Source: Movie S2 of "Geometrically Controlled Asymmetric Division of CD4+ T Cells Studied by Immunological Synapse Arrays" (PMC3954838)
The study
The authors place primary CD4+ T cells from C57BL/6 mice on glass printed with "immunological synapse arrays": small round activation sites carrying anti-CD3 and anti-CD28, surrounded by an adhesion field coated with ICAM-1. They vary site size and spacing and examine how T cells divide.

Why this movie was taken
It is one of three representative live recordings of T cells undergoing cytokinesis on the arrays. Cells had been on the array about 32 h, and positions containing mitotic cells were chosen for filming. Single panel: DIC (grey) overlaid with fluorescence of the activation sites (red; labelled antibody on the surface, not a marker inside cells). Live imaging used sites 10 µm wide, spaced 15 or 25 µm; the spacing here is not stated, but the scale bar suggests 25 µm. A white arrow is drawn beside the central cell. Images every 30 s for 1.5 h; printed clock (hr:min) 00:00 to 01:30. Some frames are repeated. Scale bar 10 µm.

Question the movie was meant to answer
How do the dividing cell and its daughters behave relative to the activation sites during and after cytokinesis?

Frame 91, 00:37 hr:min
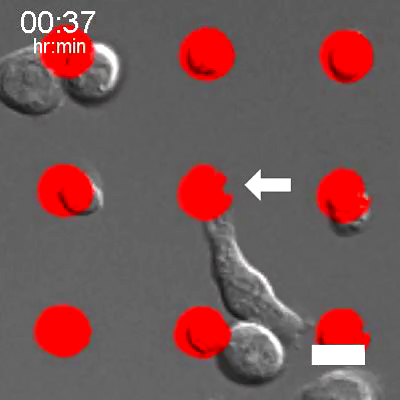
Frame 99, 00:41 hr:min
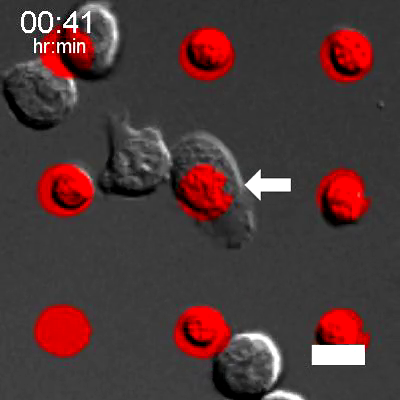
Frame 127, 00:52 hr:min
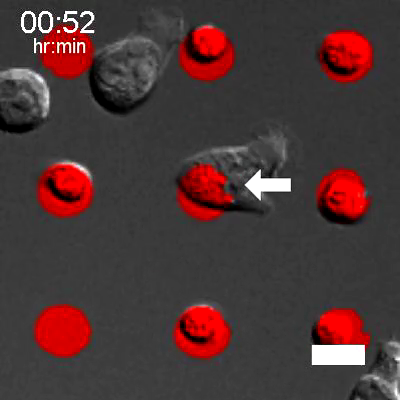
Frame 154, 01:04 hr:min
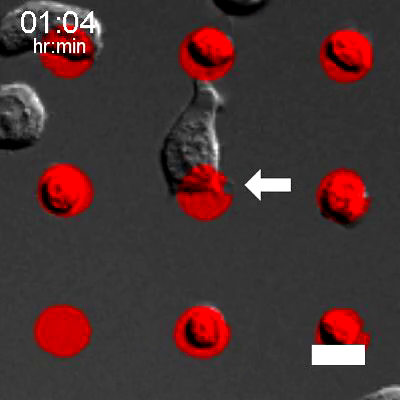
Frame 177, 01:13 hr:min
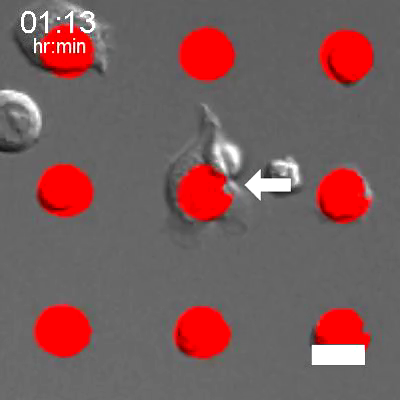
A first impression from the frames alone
The retained rear turns into the new front: the site contact respreads before the distant front collapses. Seen: the daughter crawls far onto ICAM-1, leaving only a narrow neck on the mother's site. Near 00:38 and 01:27 the cell end on the site broadens while the distant front is still extended or advancing. The far front then becomes blunt and retracts, and the body returns within about one to two minutes. Related sequences occur near 01:06 and 01:17. Known: a uropod normally trails and contracts, while T cell receptor engagement can start actin assembly. Inference: a small anti-CD3 contact left in the rear may periodically restart protrusion there and reverse the cell's polarity, so the site would act as a recall point and not only as an anchor. The repeated order in time makes passive elastic recoil alone less likely, but spontaneous repolarisation and blocking by neighbours remain possible.

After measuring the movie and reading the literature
Anchored T cell reverses from its tail
In one filmed daughter T cell, a thin tail left on the activating spot broadened again before the far front pulled back in 4 of 5 excursions, and the cell returned to the spot all five times; why this happens was not tested.

What could not be tested comes first. There is no non-signalling adhesive site, no inhibitor and no actin, Rac or calcium signal, so the cause of these reversals is open. One daughter in Movie S1 speaks against the idea that a tail contact suffices: its tail is dragged over the site, does not respread, and the cell leaves. Movie S3 gives no clean test.

What is seen concerns one cell. After the bridge to its sister has gone, the white-arrowed daughter makes five excursions, its front reaching about 24-34 µm from the site centre while a narrow neck stays on the site. It returns five times out of five.

I measured how much of the site is covered, how far the cell spreads beyond it on the side away from the body, and how far the old front reaches. The texture measure separates occupied from empty sites; the pattern does not drift, and duplicate and saturated frames were identified. Site coverage rises before the front retracts in 4 of 5 excursions and ties in the fifth. By the stricter measure, spread beyond the site, the site end leads in 3 of 5 and ties in 2. One of those three has a passenger cell on the site, so two excursions (00:46 and 01:27) are clean on both. Front retraction is clearly first in none. In the 01:27 case the site end spreads beyond the site while the front still reaches about 31 µm; one interval later it is at 18 µm, then 8 µm.

Leads are only one to three 30-s frames, and a thin front could retract unseen in DIC. Three fronts had plateaued before the tail respread, and one had already lost its broad lamella. A stalled front followed by ordinary repolarisation from the only attached end is therefore a serious rival; recoil alone is not, because the new lamella reaches past the site in all five.

The source paper calls this daughter anchored and stably interacting; Figure 5A shows none of the turns. The nearest published result (PMC5775504) is T cells that protrude off 10-µm anti-CD3 spots yet stay, attributed to retraction from the non-stimulatory area. New here is only the timing in one post-mitotic cell. The order matches rear stimulation in neutrophil-like cells (PMC8595366), and fits receptor-driven Rac activity making extra lamellipodia (PMC2928276).

My judgement: a real, repeated behaviour of one cell and a new case of a known kind. Signalling from the retained contact is slightly favoured; adhesion plus repolarisation is not excluded.

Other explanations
1. Adhesive anchor plus ordinary repolarisation (about 35%). The front of a stretched cell stalls and the only other attached end spreads. For: plateaus before respreading in E3, E4 and E5. Against: in E1, E2 and at E5 f211 the front is extended or advancing as the site end broadens. Anti-CD3 is itself a strong adhesive ligand, so this cannot be separated here.
2. Passive recoil alone (about 5%). Against: spread beyond the site on the far side in 5 of 5. Recoil probably helps the fast final return.
3. Blocking by neighbours (about 10%; likely contributory in E1 and E3). For: E1's front touches a cell, E3's meets a small cell it drags back. Against: E2 and E5 show no evident obstacle at the tip.
4. Artefact (about 5%). Against: no drift, duplicates and saturated frames identified, sequence visible by eye. A thin front lamella could retract unseen in DIC, which would shorten or remove one-frame leads.

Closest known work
PMC5775504 (opened; main text, not its movies) is the nearest: T cells on 10-µm anti-CD3 spots in ICAM-1 plus CCL21. Naive human CD8 cells protrude in different directions off the spot yet stay for hours, 'apparently because of interspersed preferential retraction from the non-stimulatory area'. Same: geometry, excursions, retention. Differs: resting cells, not a dividing cell's daughter; an index, not front/rear timing; retraction of the outer end, not rear respreading, given as the reason.
PMC8595366 (opened at passages): optogenetic rear stimulation of HL60 cells; the rear responds first, the old front later; polarised rears can be refractory. Same order; different cell and receptor.
PMC2928276 (opened at passages): T cell receptor activation via Rac gives multiple lamellipodia and loss of uropod; not local.
PMC3954838 (source, opened): the data, not the finding.
Left as new: only the timing at the turn, in one post-mitotic CD4 T cell. Searches reach open-licence papers only; older T cell polarity work was not checked.

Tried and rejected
Automatic front positions in E1 and at E2 f110 were contaminated by touching neighbours: E1 was replaced by hand-read tips, E2 f110 ignored. Saturated-frame coverage discarded. Bridge-stage excursions (f53-70) not counted because the sister shares the site. Movie S1's return at f83-93 not counted (bridge, neighbour). The late Movie S1 white cell at a site corner shows no completed reversal. A reversal rate on plain ICAM-1 was not measured because free cells cross the field briefly.

